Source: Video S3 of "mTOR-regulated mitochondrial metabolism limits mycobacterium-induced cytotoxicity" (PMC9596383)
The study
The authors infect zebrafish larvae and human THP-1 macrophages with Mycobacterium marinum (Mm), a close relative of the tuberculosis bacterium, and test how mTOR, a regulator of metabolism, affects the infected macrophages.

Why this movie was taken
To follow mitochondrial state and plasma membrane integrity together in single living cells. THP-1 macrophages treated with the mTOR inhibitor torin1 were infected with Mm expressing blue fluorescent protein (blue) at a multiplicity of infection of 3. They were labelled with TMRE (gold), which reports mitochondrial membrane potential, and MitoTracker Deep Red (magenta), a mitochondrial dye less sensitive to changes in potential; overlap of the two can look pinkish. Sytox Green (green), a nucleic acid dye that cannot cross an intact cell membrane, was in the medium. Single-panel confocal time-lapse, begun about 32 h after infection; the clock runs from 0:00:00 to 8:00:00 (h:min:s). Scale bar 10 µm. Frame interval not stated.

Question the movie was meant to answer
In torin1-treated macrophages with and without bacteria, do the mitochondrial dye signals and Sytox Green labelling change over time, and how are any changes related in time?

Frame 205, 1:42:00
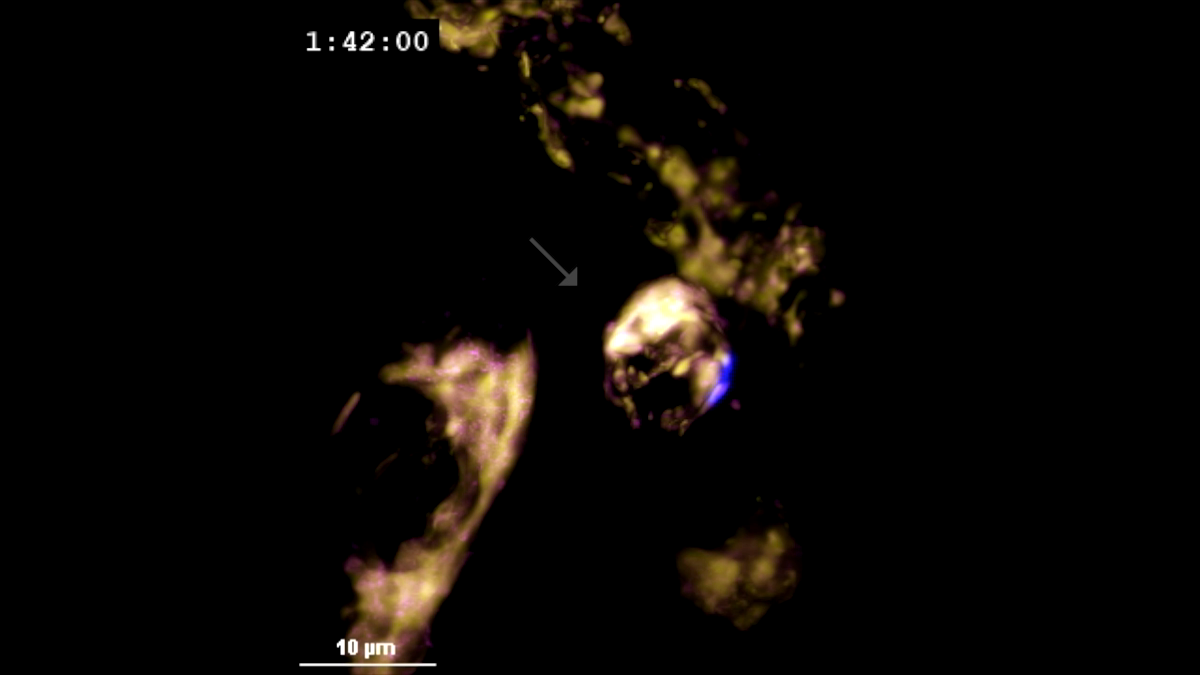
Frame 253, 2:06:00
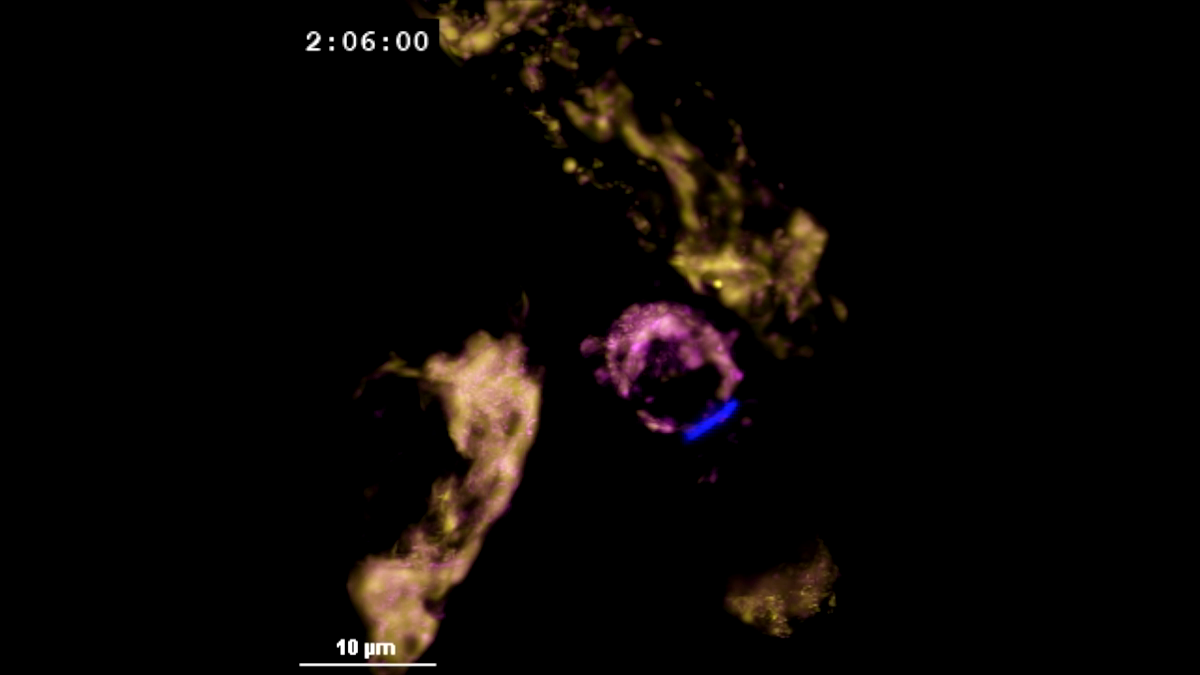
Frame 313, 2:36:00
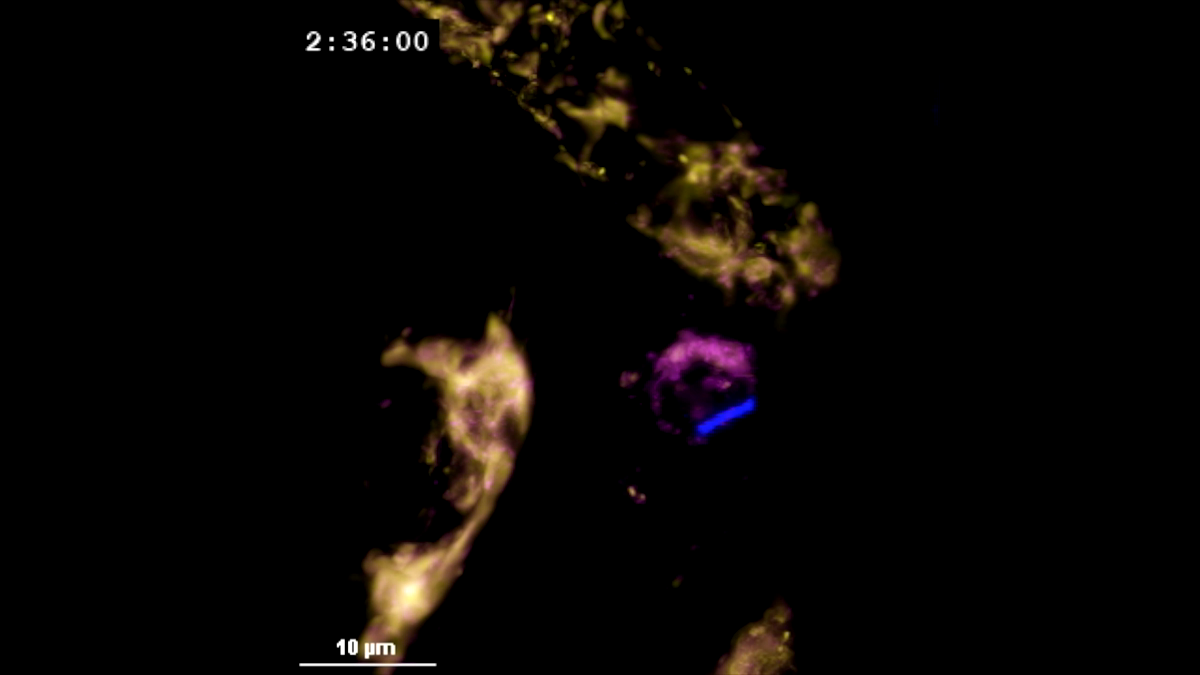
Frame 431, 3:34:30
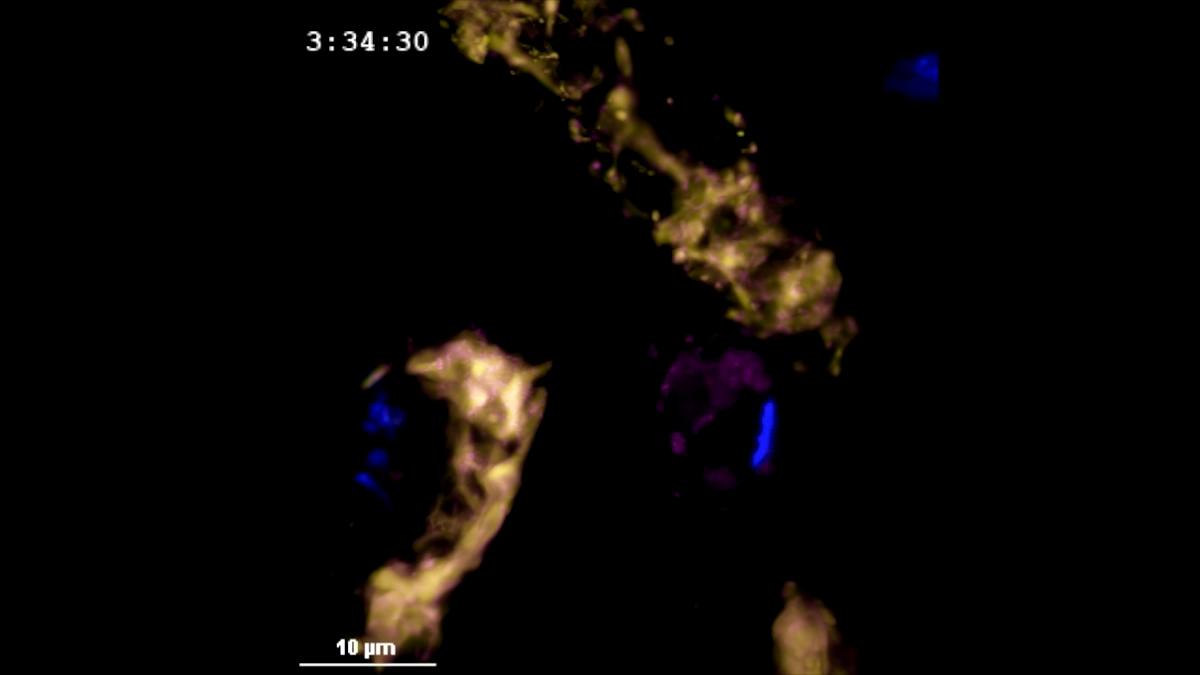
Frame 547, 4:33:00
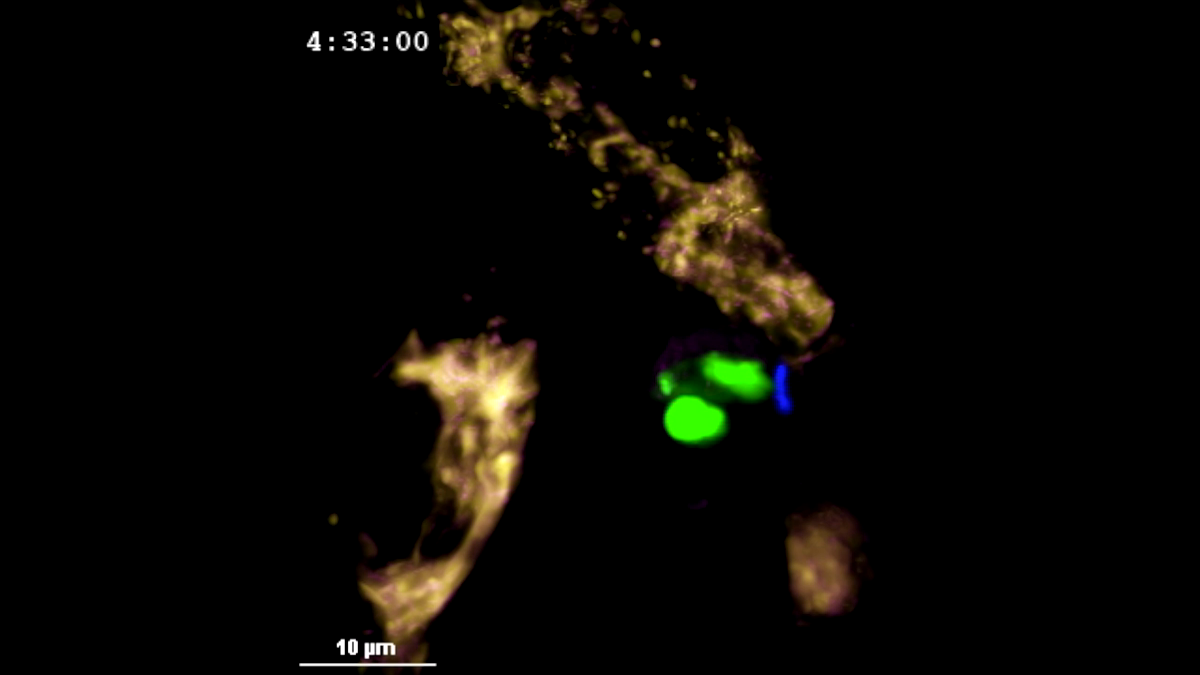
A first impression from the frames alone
Depolarized but Sytox-tight for almost two and a half hours. Frames: TMRE collapses between 1:54 and about 2:06, yet Sytox Green is first seen in the nucleus only at 4:25:30. The neighbours keep TMRE throughout. Established: failing ATP supply can stop ion pumps and lead to lysis, whereas gasdermin pores usually open soon after mitochondrial failure in pyroptosis. Inference: the cell passes through a long intermediate state, either living on residual or glycolytic ATP or waiting for a separate lytic trigger. If general, there may be a window in which the cell could be rescued. This is one cell.

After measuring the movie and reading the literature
Dead mitochondria, sealed cell for over two hours
One infected macrophage in this movie loses most of its mitochondrial charge about two hours or more before its outer membrane lets in a death dye, but the paper already plots this cell and five others, and only this one of the six shows so long a gap after an abrupt loss.

The cause of the wait cannot be tested here: there is no ATP, calcium, small-dye, caspase or inhibitor measurement, and no other movie opened carries a mitochondrial dye (0 of 3).

The observation itself is real, in one of one dying cell. The TMRE signal of the arrowed infected macrophage, as the green/blue ratio, is halved by 2:03 and down to a quarter by 2:29, while Sytox first enters at about 4:26 and approaches saturation within minutes. Two of two measured neighbours keep their dye (x0.98 to x1.16), so global bleaching or a gain change cannot explain it. Two corrections apply. Loss is not complete by 2:06: about 39% of displayed signal remains, with a tail to about 3:06, so the lag is 2.4 h from half loss but only 1.3 h from near-total loss. And part of the first dip at 1:54-1:59 is movement or focus, since both dyes dip together.

The authors already show this. Figure 4C is this cell with times from -2h30 to +5 min, and Figure 4D plots six dying infected cells aligned to Sytox entry. TMRE falls first in 6 of 6. A gap over two hours after an abrupt fall occurs in 1 of 6, this cell; the two other abrupt cells wait about 0.9 and 0.5 h (read by eye). Cells 4 and 5 decline slowly, then fall about 0.5-1 h before Sytox; cell 6 declines for hours without a clean step. So the order is constant and the duration is not, and a general rescue window of two and a half hours is not supported.

A depolarised but sealed state is also known from M. tuberculosis infection of human macrophages: at 24 h nearly all TMRM is lost while 65% of cells still exclude Sytox (PMC8557205). In pyroptosis the single-cell lag is about 18-21 min (PMC6294780), shorter than here.

On mechanism the pixels give hints only. At entry Sytox lights two, then three, separate bodies about 3 µm across that later swell and merge, as if the nucleus had condensed or fragmented before lysis. The dye-marked outline shrinks from about 9.7 to 7.8 µm, though fading dye could do this. Against an apoptosis-like course, the blebs I first thought began at depolarisation were as common before it, nuclear lobes could look like fragments, and caspase-9-mutant fish were not protected.

Verdict: a correct observation, already in the source figure, with little added interest. Many cells with a live DNA dye, a caspase reporter and an ATP sensor would decide what sets the wait.

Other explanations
Mechanism is undetermined; probabilities are judgements for this one cell.
1. Apoptosis-like death, then secondary necrosis (about 40%). For: on Sytox entry the stain is two, then three, separate compact bodies (about 1,140-1,220 px each at 4:27, about 2.9 µm) that later swell and merge into one mass. The dye-marked outline also shrinks from about 9.7 to 7.8 µm equivalent diameter after 2:10. Against: shedding of blebs at depolarisation is NOT supported, small detached objects were as common before (median 6-7.5 at 1:45-2:00) as after (4-6). The outline also varied earlier (8.9 µm at 1:00-1:30), and its shrinkage may be dye fading. The bodies could be lobes of one nucleus in projection. No nuclear or caspase marker. Caspase-9-mutant fish were not protected.
2. Residual or glycolytic ATP, then passive lysis (about 25%). Untested; the authors report that torin1 reduces glycolysis (caption of figs3.jpg).
3. Separate lytic trigger such as gasdermin, MLKL or NINJ1 (about 25%). Untested; in pyroptosis TMRM loss leads Sytox by about 18-21 min, shorter than here. ASC mutation and Nec-1 did not rescue fish.
4. Membrane already leaky to smaller molecules: not excluded by Sytox alone.
5. Artefact (below 5%): neighbours and authors' traces argue against; a brief focus or motion dip at 1:54-1:59 is real but does not explain the G/B fall.

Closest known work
PMC9596383 (source, opened): same cell and lag, plotted with five others. What it leaves unsaid: spread of the lag.
PMC8557205 (opened passages): nearest independent result. Mtb-infected primary human macrophages lose TMRM early; at 24 h TMRM is almost all lost while 65% remain Sytox negative. Same depolarised-but-sealed state; population counts, not tracked single cells; no mTOR inhibitor.
PMC6294780 (opened passages): single-cell TMRM then Sytox in pyroptosis, about 18-21 min. Same method, shorter lag, no mycobacteria.
PMC13470034 (opened passages): Mtb-infected THP-1, lysosomes tracked for 2 h before rupture; apoptosis and GSDMD cleavage.
PMC6288192 (opened passages): apoptotic THP-1 and Jurkat cells pass to secondary necrosis; no mycobacteria.
PMC12697764 (opened passages): secondary necrosis without GSDME, HeLa.
PMC6368550 (abstract only): Mtb necrosis and permeability transition.
Left as new: nothing in the observation; only an untested idea that lag sorts modes of death.

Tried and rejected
Bleb shedding starting at depolarisation: I read it by eye, measured it, and it failed. Collapse complete by 2:06: rejected. MTDR steady until 2:41: wrong, it dips at 1:51-2:00 and recovers. General 2.5 h window: rejected, 1 of 6 cells. Global bleaching or gain change: rejected. Early Sytox entry: none found beyond 2 faint pixels and one speck. Splices: regular export duplication, none examined at the event suggests a cut. Test in other movies: impossible, no mitochondrial dye. First single-channel unmixing plot was unreadable, so the tabulated values were used. Searches 18-20, 25, 26, 31, 32 and 35 found no closer single-cell infection timing than the source.

